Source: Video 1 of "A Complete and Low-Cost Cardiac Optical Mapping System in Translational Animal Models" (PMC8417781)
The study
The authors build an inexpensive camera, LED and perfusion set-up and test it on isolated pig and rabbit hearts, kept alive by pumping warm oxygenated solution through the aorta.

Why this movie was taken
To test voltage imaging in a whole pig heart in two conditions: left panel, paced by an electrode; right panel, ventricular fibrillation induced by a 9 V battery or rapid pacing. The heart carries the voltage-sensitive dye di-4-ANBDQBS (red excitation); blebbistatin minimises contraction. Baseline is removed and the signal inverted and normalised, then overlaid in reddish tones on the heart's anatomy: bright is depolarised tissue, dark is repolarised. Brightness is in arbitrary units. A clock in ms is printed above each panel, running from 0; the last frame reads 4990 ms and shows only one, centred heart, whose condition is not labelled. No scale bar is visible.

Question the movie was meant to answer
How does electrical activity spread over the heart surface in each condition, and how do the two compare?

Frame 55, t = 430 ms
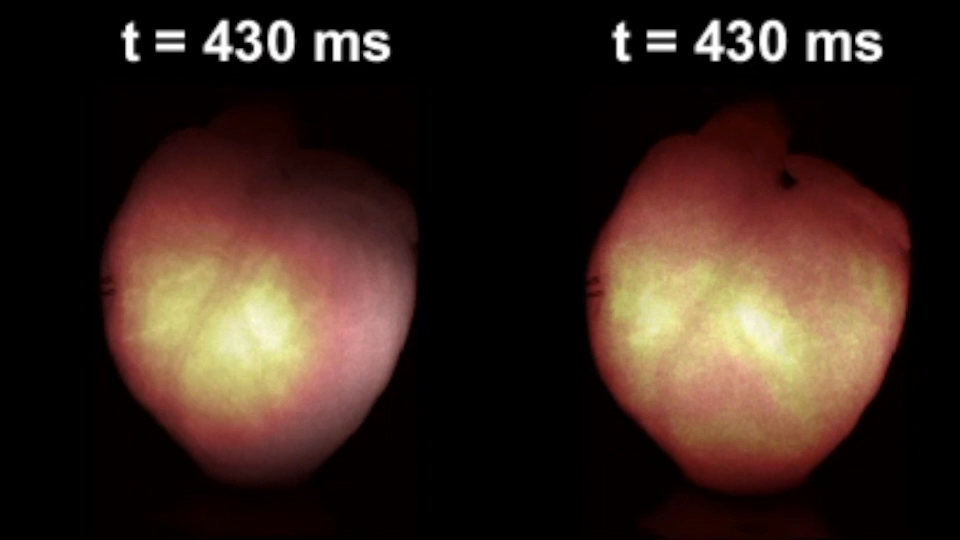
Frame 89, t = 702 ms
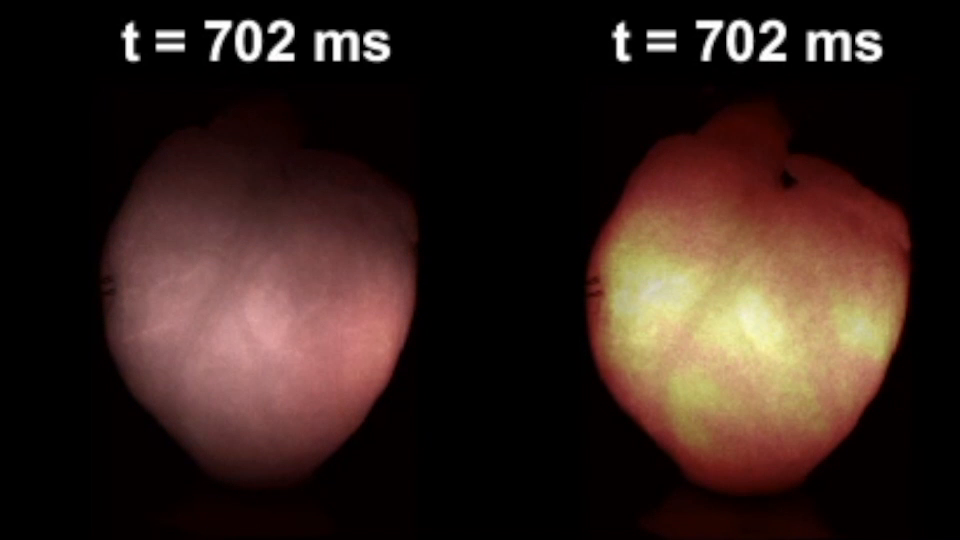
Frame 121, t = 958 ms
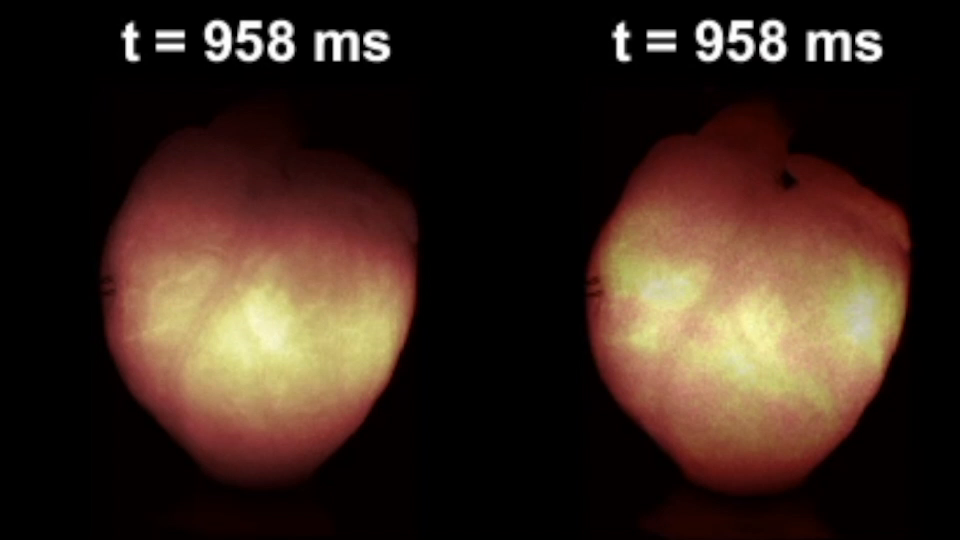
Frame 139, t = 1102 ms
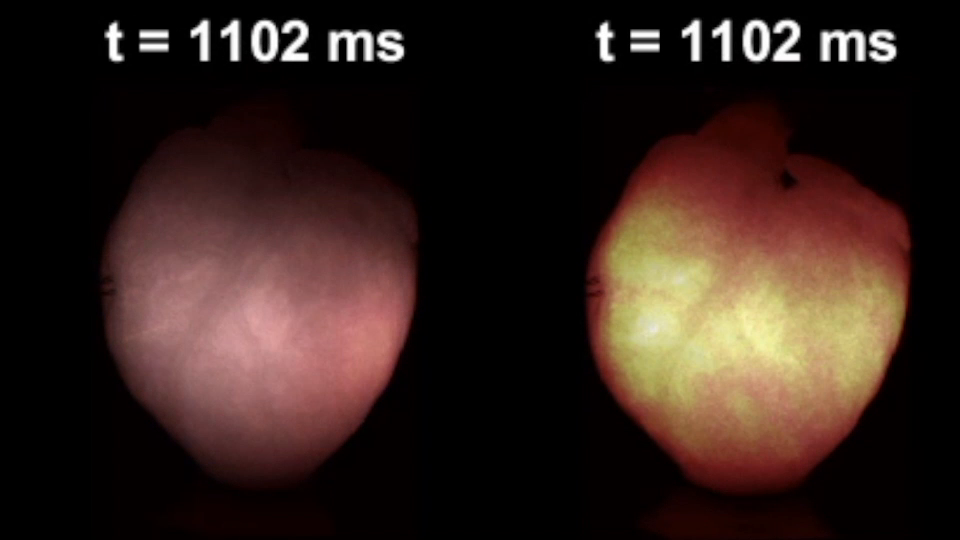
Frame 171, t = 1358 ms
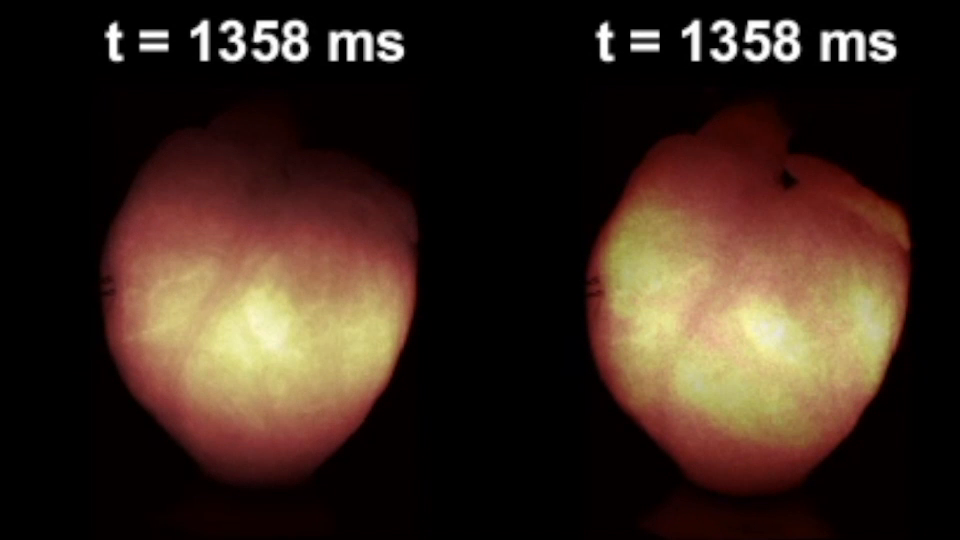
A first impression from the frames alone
Slow, nearly regular independent rhythm at the base during fibrillation, with one early discharge that seems to reset it. The strip discharges near 238, 894, 1358, 2030, 2718 and 3406 ms. Intervals are about 656, 464, 672, 688 and 688 ms, so five gaps include four near 670-690 ms and one short one. After the short gap the rhythm resumes at its usual interval instead of pausing to compensate. Muscle entered by fibrillation waves at random should give irregular gaps. A pacemaker-driven atrium, reset once by an early impulse (possibly retrograde), would give this pattern. The strip is lit at 286, 1358 and 3422 ms, and each discharge lasts only some tens of ms. The atrial identity and the reset are guesses from few events.

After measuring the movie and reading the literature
Left atrium beats slowly while pig ventricles fibrillate
In one isolated pig heart, a flap at the position the authors label left atrium fires seven separate times in five seconds while the ventricles below it fibrillate about 13 times a second, though whether these beats come from the atrium's own pacemaker or leak back from the ventricles cannot be told.

In ventricular fibrillation the atria, joined to the ventricles only through the AV node, may keep a slower beat. One pig heart in this movie appears to show this. A flap at the upper right edge, where the paper labels LA, flashes as a sharply bounded unit. The adjacent ventricle oscillates at 13 Hz; most of the flap peaks at 1.4-2.8 Hz.

The claim of a nearly regular rhythm with one reset is weakened by a discharge the first reader missed. There are seven, and the gaps are 656, 448, 672, 704, 688 and 848 ms: four of six cluster, two do not. Random models reach such clustering in 1.4-6.8% of draws. A reset fits the one early beat, but the unexplained 848 ms gap shows that the cycle varies anyway. A weak eighth event at 1022-1024 ms, within a bright ventricular wave, cannot be ruled out.

All seven events survive removal of neighbouring ventricular signal (residual z 15-36), and the flap's edge hardly moves during them (0.1-0.2 px). Scattered light and motion are therefore unlikely causes. Direction of spread is not resolved: five of seven run from mid-flap to tip, by less than a frame. Phase locking to the ventricle is borderline (p=0.056).

In the paced panel the flap steps up a second time in 12 of 12 beats, 119 +/- 3 ms after the ventricle, with an added component shaped like an action potential. I read this as backward conduction, 1:1 at 400 ms, at about 80%. Against it, the apparent edge shifts by up to 0.9 px around the same time, so contraction may contribute, and only the red channel rises. If right, it means that beats in fibrillation need not be independent of the ventricles. Pacemaker, leakage and a mixture all remain open; no electrogram or AV block is available to separate them.

The two rabbit movies do not repeat it: their appendage regions fire every 145-163 ms, irregularly. The claim is thus about one pig heart and five seconds.

The source paper labels LA but shows no atrial trace, and the passages read do not discuss its rhythm. Atrial sinus rhythm during ventricular fibrillation is already reported in a patient (PMC4120493), so this is a new case of a known kind. The linked raw recordings could time the flap at 2 ms and test the driver.

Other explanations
1. Ventricular muscle at the base, 4%: it skips nearly all of about 64 counted ventricular peaks and has a sharp edge. 2. Scattered ventricular light, 2% as cause of events: neighbours explain 60% of non-event variance, so it shapes peaks and ripples, but residual events remain at z 15-36. 3. Motion. The paper says atrial contraction is hard to stop. In fibrillation the flap edge moves on average only 0.1-0.2 px in events, so motion is unlikely as their cause. In the PACED panel it is a live rival, about 15%: the apparent edge shifts by 0.6-0.9 px per beat and returns at about the time of the late step. A brightness change at the edge could give the same shift; the movie cannot separate them. Green did not rise with the paced step; only red did, whereas fibrillation events raise green. This may be the low end of the colour scale, but counts against a simple match. 4. Missed weak beats, about 10-15%: 1022-1024 ms is the one candidate. 5. Fully random entry of waves: disfavoured, not excluded.

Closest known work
PMC4120493 (opened) is nearest: a patient whose atria were in sinus rhythm during ventricular fibrillation, by echo and device electrograms. Same: slow organised atrium above fibrillating ventricles. Differs: human, AV node ablated, electrogram proof of sinus rhythm, which is lacking here. PMC10656738 (opened in part): regular atrial sensing giving way to sinus bradycardia and arrest during ventricular fibrillation, in a diseased human heart. PMC8417781 (source, opened): holds the movie and the LA label, no analysis. Left as new: only that it can be read in an optical movie of one pig heart, with a late 1:1 flap step in the paced panel. Eight searches found no direct optical match; they cover open titles and abstracts only.

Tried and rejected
Independent slow rhythm in the paced panel: residuals after folding at 400 ms show none; a 1:1 late step was found instead. My earlier wording of medial-to-tip spread in fibrillation: withdrawn, 5 of 7 with sub-frame differences. Paced spread from 147 to 162 ms is also only one frame. My earlier statement that no plateau of 48 ms or more lies outside the events: wrong, there is one at 1024 ms. Rises near 4080 and 4960 ms: single frames with bright ventricle. Phase locking p=0.056. Regularity: not decisive with six gaps. Scripts in checks (partly) and 31 failed and were rerun.

